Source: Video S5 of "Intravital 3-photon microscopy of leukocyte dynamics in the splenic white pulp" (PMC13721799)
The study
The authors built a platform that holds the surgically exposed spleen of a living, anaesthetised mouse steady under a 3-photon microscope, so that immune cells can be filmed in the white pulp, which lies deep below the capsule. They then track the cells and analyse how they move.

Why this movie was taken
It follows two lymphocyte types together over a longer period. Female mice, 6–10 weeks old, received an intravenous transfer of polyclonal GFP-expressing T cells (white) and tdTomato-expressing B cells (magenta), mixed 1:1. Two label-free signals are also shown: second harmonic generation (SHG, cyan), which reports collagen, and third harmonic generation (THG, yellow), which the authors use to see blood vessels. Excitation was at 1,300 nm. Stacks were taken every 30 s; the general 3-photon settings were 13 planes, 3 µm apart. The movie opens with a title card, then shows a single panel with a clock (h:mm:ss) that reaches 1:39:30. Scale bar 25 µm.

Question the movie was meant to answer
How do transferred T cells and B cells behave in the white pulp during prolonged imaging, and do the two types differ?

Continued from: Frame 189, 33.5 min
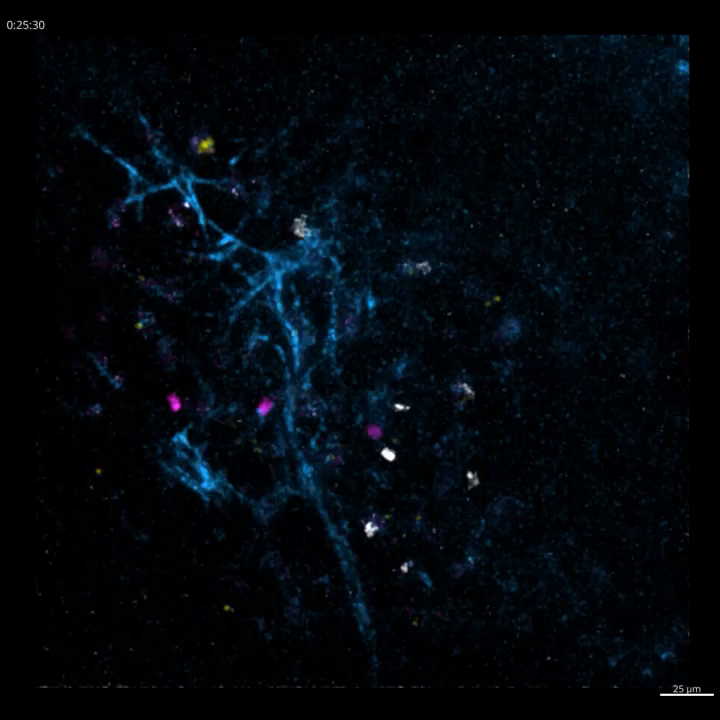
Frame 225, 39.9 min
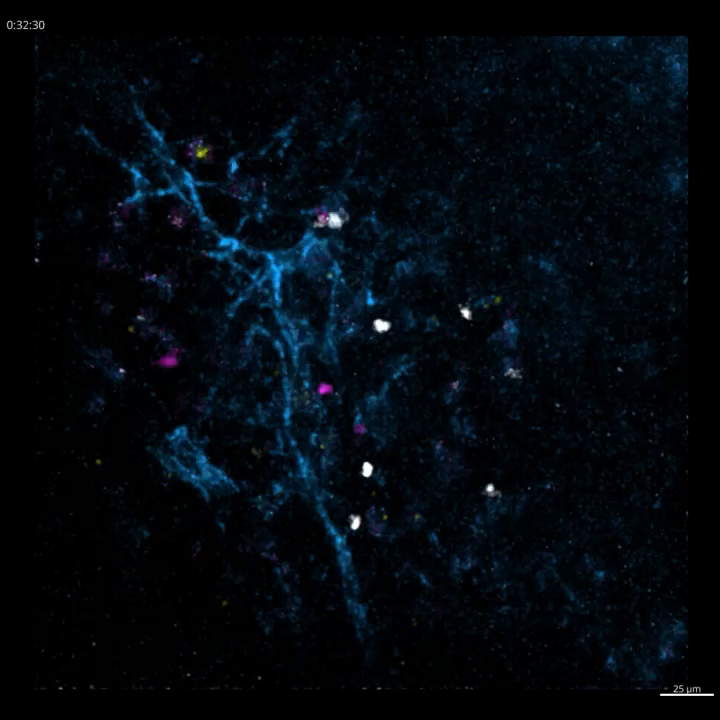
The T and B cells now meet at close range, but briefly, as expected for passing surveillance rather than antigen-driven conjugation. A T cell about 11–12 µm from the anchored B cell reaches it by 28:30–29:00, overlaps it at 30:00, and is clear by 31:30, ending about 19 µm away. Touch and overlap in depth look alike here. The B cell stretches as the T cell leaves but shifts only about 7 µm overall, so the encounter does not dislodge it. A second B cell appears beside the T cell at the collagen hub by 31:30 and lies against it at 32:30, too recently to judge.

The lower B cell that had been crawling beside the trunk now crosses it, covering about 29 µm at roughly 4 µm/min and dimming partway, probably by passing over or under it. Its net travel since 18:00 is about 63 µm.

One T cell starts beside the short strand and runs about 38 µm away from it, toward the curved collagen lateral to the hub, at 6–9 µm/min for most of the way, then nearly stops. The hub T cell creeps at about 2 µm/min. It is granular and, at its largest, about twice the usual T-cell area, so it may be several cells or GFP material inside a phagocyte.

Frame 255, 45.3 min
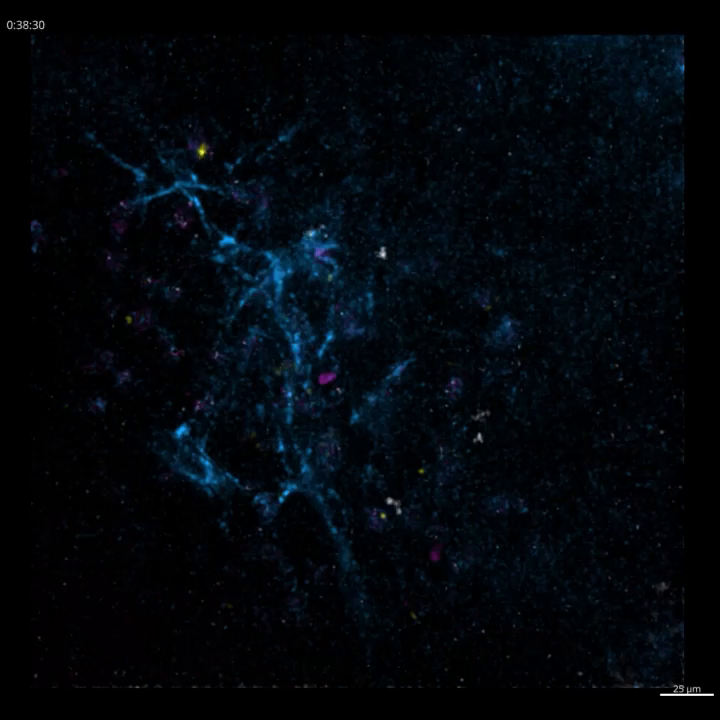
The T cells again combine runs with pauses, and one outpaces every B cell that can be followed. The T cell lateral to the collagen hub hardly shifts at first, then covers about 9, 15 and 12 µm in successive minutes from 33:30, before slowing to about 3 µm/min. The granular hub T cell still creeps at 2 µm/min. The B cell touching it is not clearly visible by 34:30, so any contact was probably brief. A lobed B cell lies about 11 µm from it at 38:30, but may be a different one.

A long-distance B cell has settled: the one that crossed the trunk now moves only about 5 µm in 6 min on its lateral side. The B cell anchored by the small strand does the opposite, creeping about 10 µm to within roughly 19 µm of it, then fading by 38:30, probably into another depth. A newly arrived B cell crawls about 20 µm at a steady 4 µm/min. The left-hand B cell stretches, advances about 10 µm, then disappears.

The T cells dim together by 38:30 as different collagen detail appears, so a focal shift is likelier than mass departure.

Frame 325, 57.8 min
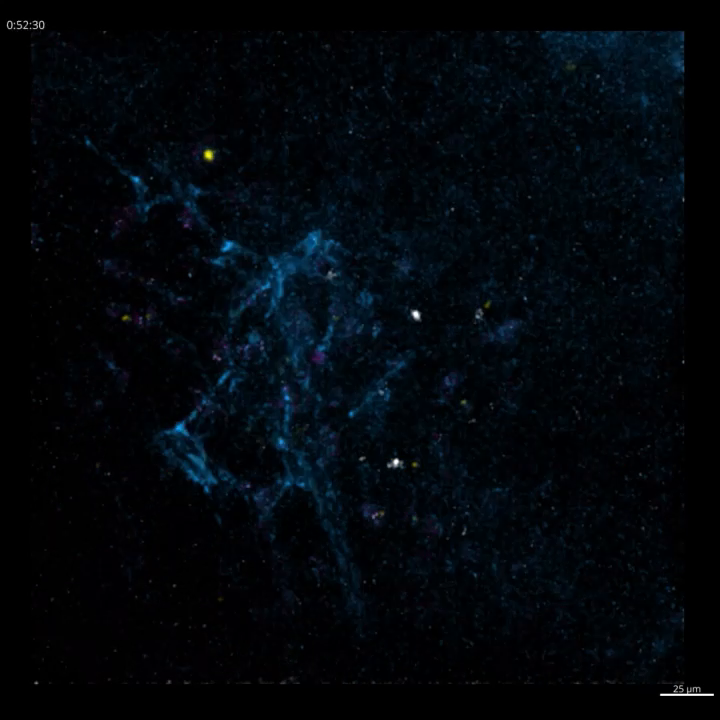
The T cells keep renewing themselves in view, while two B cells hold local positions for more than 10 min. From about 39:00 to 42:30 hardly any bright T cell remains. Collagen detail weakens at 39:00–40:30, so focus contributes, but it partly recovers by 41:00 while the T cells do not. Two bright ones appear by 43:00, near the trunk and near the lateral group, and another is on the hub by 47:00. This staggered return favours migration through depth over a focal shift alone.

T-cell behaviour still varies. Near the trunk one shifts only about 5 µm from 48:00 to 50:00, while the one crossing the hub covers about 20 µm from 47:00 to 50:00, near 7 µm/min.

The B cell that crossed the trunk is now the clear stayer: it moves about 8 µm to the lower tip of the curved collagen by 41:00, then stays within about 6 µm, which suggests retention by local stroma or an unlabelled cell. It dims at 52:30 as nearby collagen changes, so focus may contribute. The B cell earlier anchored by the small strand leaves only faint traces at the strand's end near 44:00 and 50:00, and may lie just outside the imaged depth. The lower B cell wanders within about 10 µm through 50:00, so it is confined too, and is then no longer clear.

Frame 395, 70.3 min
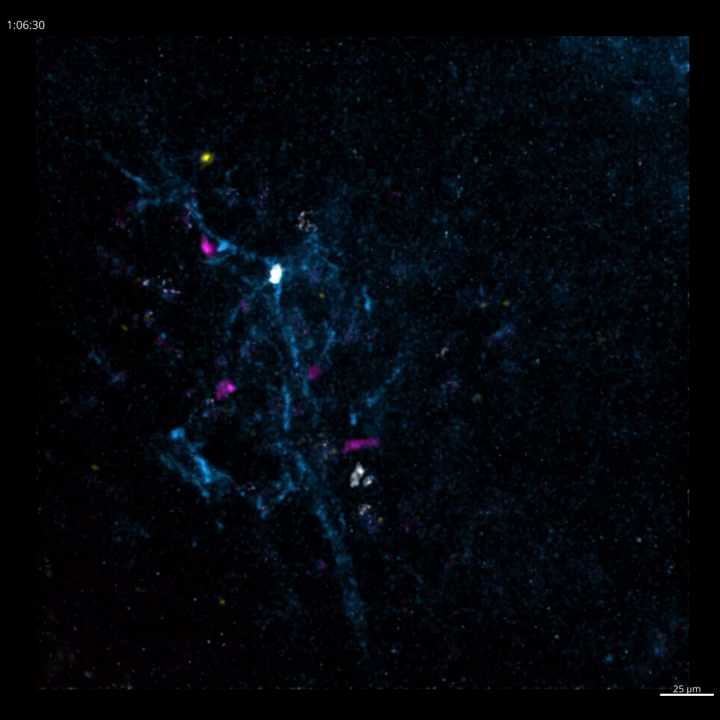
One T cell now makes the longest directed T-cell journey so far, showing that T cells can keep a heading as well as run and pause. From the open parenchyma it crosses roughly 70 µm to the collagen hub in 14 min and can be followed in nearly every 30 s view, at about 5 µm/min net. Stromal tracks or a chemokine cue could guide it, but neither is visible.

The B cells split into movers and stayers. One crawls about 25 µm beside the trunk from 1:02:00, and another reaches a collagen knot from 1:04:00, both at 5–6 µm/min and so no slower than this T cell. The B cell that earlier crossed the trunk stays within about 7 µm at the curved collagen's tip, supporting retention. Another brightens at the short strand's tip by 54:30, where the anchored cell faded, so it may be that cell back from another depth. At 1:06:00 a second small body lies beside it, and at 1:06:30 they form one outline about 17 µm long: two touching cells, or one stretched cell.

One or two T cells flank that B cell from 1:00:00 to 1:02:30 and are gone by 1:03:30, consistent with brief contact. The lower T cells keep changing in number; general dimming at 59:30 is probably optical.

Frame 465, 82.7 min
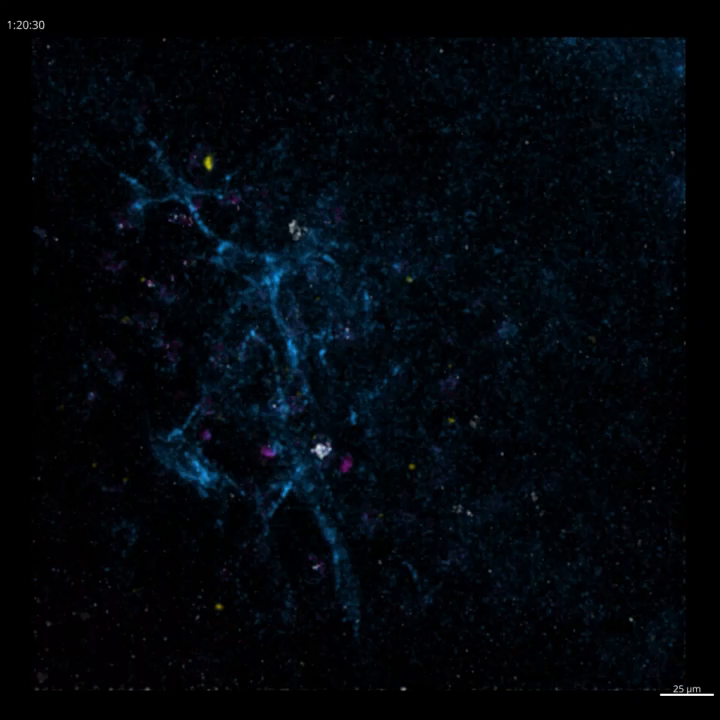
The T and B cells now show the longest close association so far, so not all their encounters are brief. The long outline at the short strand's tip parts by 1:07:00 into a B cell that stays and a fainter body that ends about 20 µm away, so it probably held two cells. A T cell lies within about 11 µm of the remaining B cell, centre to centre, from 1:11:00 to 1:19:30, shifting from one side to the other, and is about 13 µm away by 1:20:30. The changing arrangement suggests a loose, mobile contact, although several T cells could have taken turns or overlapped in depth. In other work, antigen-specific T–B pairs can last much longer, so this need not mean antigen recognition.

The T cell that travelled to the hub meets another B cell by 1:08:30, passes it by 1:10:30, and has dimmed by 1:11:00. That B cell then turns outward, often at 6–7 µm/min, with one 8 µm step in 30 s.

The B cell settled at the curved collagen's tip now leaves: from about 1:07:30 it crawls roughly 40 µm to and along the trunk, slowing after 1:14:30. Its stay of about 35 min was therefore reversible. The left-hand B cell moves about 23 µm outward, then disappears.

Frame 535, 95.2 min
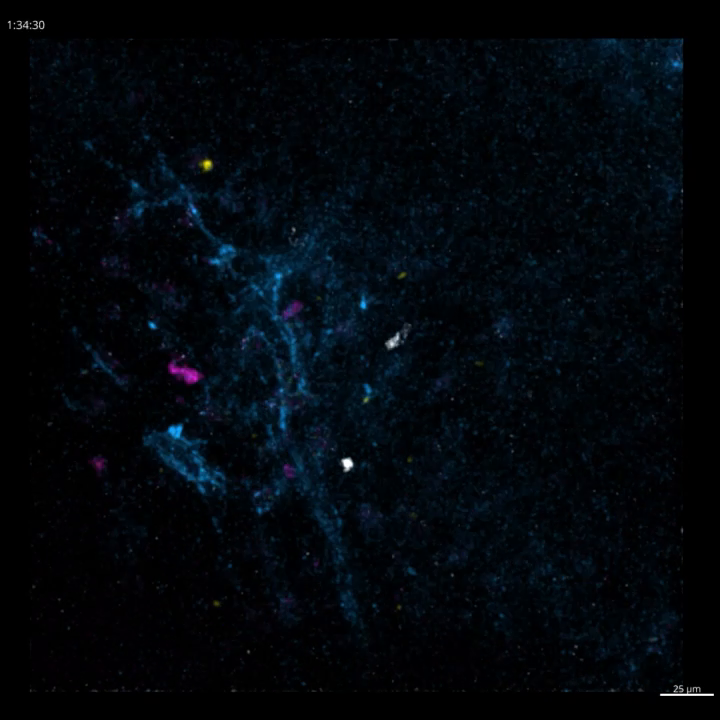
The T and B cells now show crossing paths rather than stable pairing. Between 1:25:00 and 1:27:30 a bright T cell and a left-hand B cell swap sides, each covering about 20 µm (at least 8 µm/min). The B cell stretches to roughly 24 µm, with a tail reaching its former position, probably a uropod awaiting retraction. The T cell meets that tail or overlaps it in depth. By 1:30:00 the two are about 19 µm apart; the B cell shortens, pauses, then turns away from the trunk at about 7 µm/min, while the T cell shrinks and vanishes, probably into another depth.

The B cell near the short strand outlasts its earlier T-cell association, staying local until about 1:28:00, so that contact was not needed to hold it. Another B cell travels about 40 µm to and along the trunk at 5–6 µm/min. The granular GFP-positive body on the hub, not the T cell that travelled there earlier, stays within about 5 µm for 14 min, flickering and breaking into ring-like granules. A dying cell, or GFP material inside a macrophage, fits this better than a crawling T cell.

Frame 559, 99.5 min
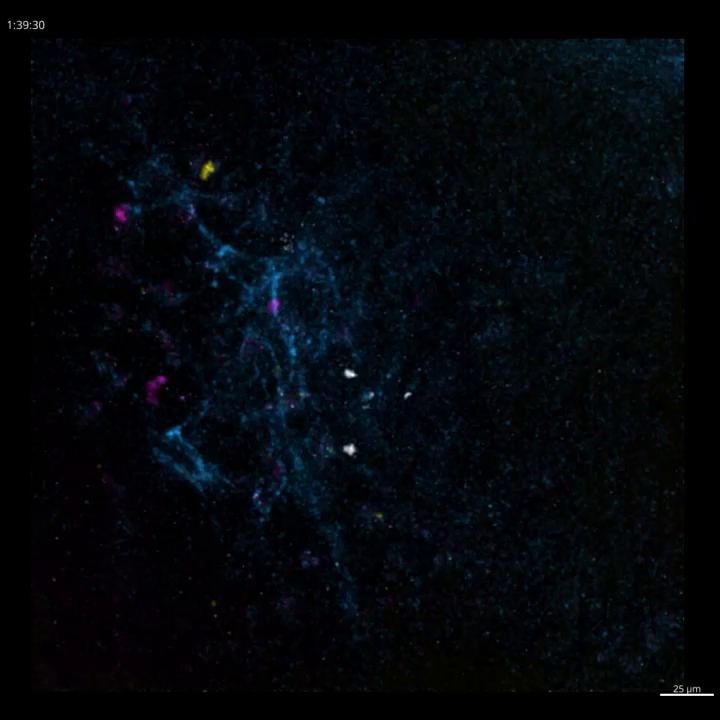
The T and B cells are still crawling and pausing after 99 min, so prolonged imaging has not stopped their motility. One T cell dims to fragments, then brightens as it covers about 25 µm at 6 µm/min by 1:38:30. The compact T cell at 1:39:30 is probably another, because two bodies about 15 µm apart are present at 1:39:00. Below them a T cell stays within 7 µm, and the hub body remains a flickering, granular remnant, so cell debris or engulfment stays possible.

The left-hand B cell branches at 1:35:30, probably trying competing protrusions, runs about 19 µm by 1:37:00, then slows and turns. Another moves 9 µm onto the trunk and holds there, perhaps adhering to stroma. A newly visible one crawls about 13 µm to a collagen branch.

Overall, the T and B cells that could be followed crawl at similar speeds, typically near 4 µm/min over 2 min and up to about 11 µm in the fastest minutes. They differ more in place, with T cells mostly on the lateral side of the scaffold and B cells more often along it or on the other side. With few cells and tracks cut by depth and focus, a population difference in speed needs the quantified three-dimensional tracks.

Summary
Transferred lymphocytes patrol the white pulp by amoeboid crawling, stretching, pulling in their rear and reorienting. Collagen, probably around an arteriole, gives landmarks; the stroma and chemokines that other work shows to guide these cells are unseen. In other work, T cells enter splenic T zones along stroma-coated perivascular paths [PMC7237890]; whether this scaffold is one is not shown. T cells lie mostly on its lateral side, B cells along it or on the other side. Both types alternate local scanning with runs and keep changing depth. One B cell travels over 60 µm between 0:18 and 0:32, settles at a collagen tip for about 35 min, then leaves along the trunk from 1:07:30. Another stays near a small strand until about 0:38. B cells meet and part around 0:19–0:22:30. T–B encounters are mostly brief, except for a loose association from 1:11 to 1:19:30. One T cell crosses about 70 µm from 0:52:30 to 1:06:30. Cells still move at 1:39. Fewer bright T cells are detected late, about two per view against seven at first, but collagen detail weakens too, so optics or depth drift contribute and this is no measure of exit.

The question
The movie answers partly. It shows clearly that T and B cells stay motile for 99 min, crawling, pausing and changing depth; the sequences around 0:07, 0:19–0:22:30 and 1:25–1:38:30 show this. The clearest difference is position: about 92% of T-cell detections lie lateral to the trunk, against a third for B cells, and B cells are within 5 µm of bright collagen twice as often (32% against 16%). Speed does not separate them here. Followed T and B cells both move at roughly 3.5–4 µm/min over 2 min, both reach about 11 µm in their fastest minutes, and both include stayers. In lymph nodes T cells average above 10 µm/min [PMC4865483], but flat projections miss movement in depth. Few cells, one region, broken tracks and focal shifts prevent a population ranking. Quantified three-dimensional tracks across mice are needed.

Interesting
1. A B cell that crossed the trunk stayed at one collagen tip from about 0:32 to 1:07, then moved on. It could be held reversibly by integrins, a dendritic cell or stromal chemokine. I am fairly confident of its identity, less of the cause. Labelling stroma and dendritic cells and blocking LFA-1/VLA-4 or CXCR5 would test this.

2. A T cell and a B cell remained loosely together from 1:11 to 1:19:30 without immunisation, at the strand tip where T and B cells also met around 0:29 and 1:01. This could be adhesive scanning or a shared stromal niche. Confidence is low, because depth overlap or successive T cells could mimic contact. Finer z-sampling, comparison with randomised tracks and antigen-specific cells would help.

3. A compact THG body near the upper collagen branch persisted from 0:00:00 to 1:39:30, shifting about 6 µm against nearby collagen, and a granular GFP-positive body recurred on the hub from about 0:22. Both could be macrophages, one lipid- or pigment-laden, the other holding GFP debris. Persistence of the first is fairly certain, identities are not. Intravascular dye, macrophage reporters and iron, lipid or death markers could distinguish these.

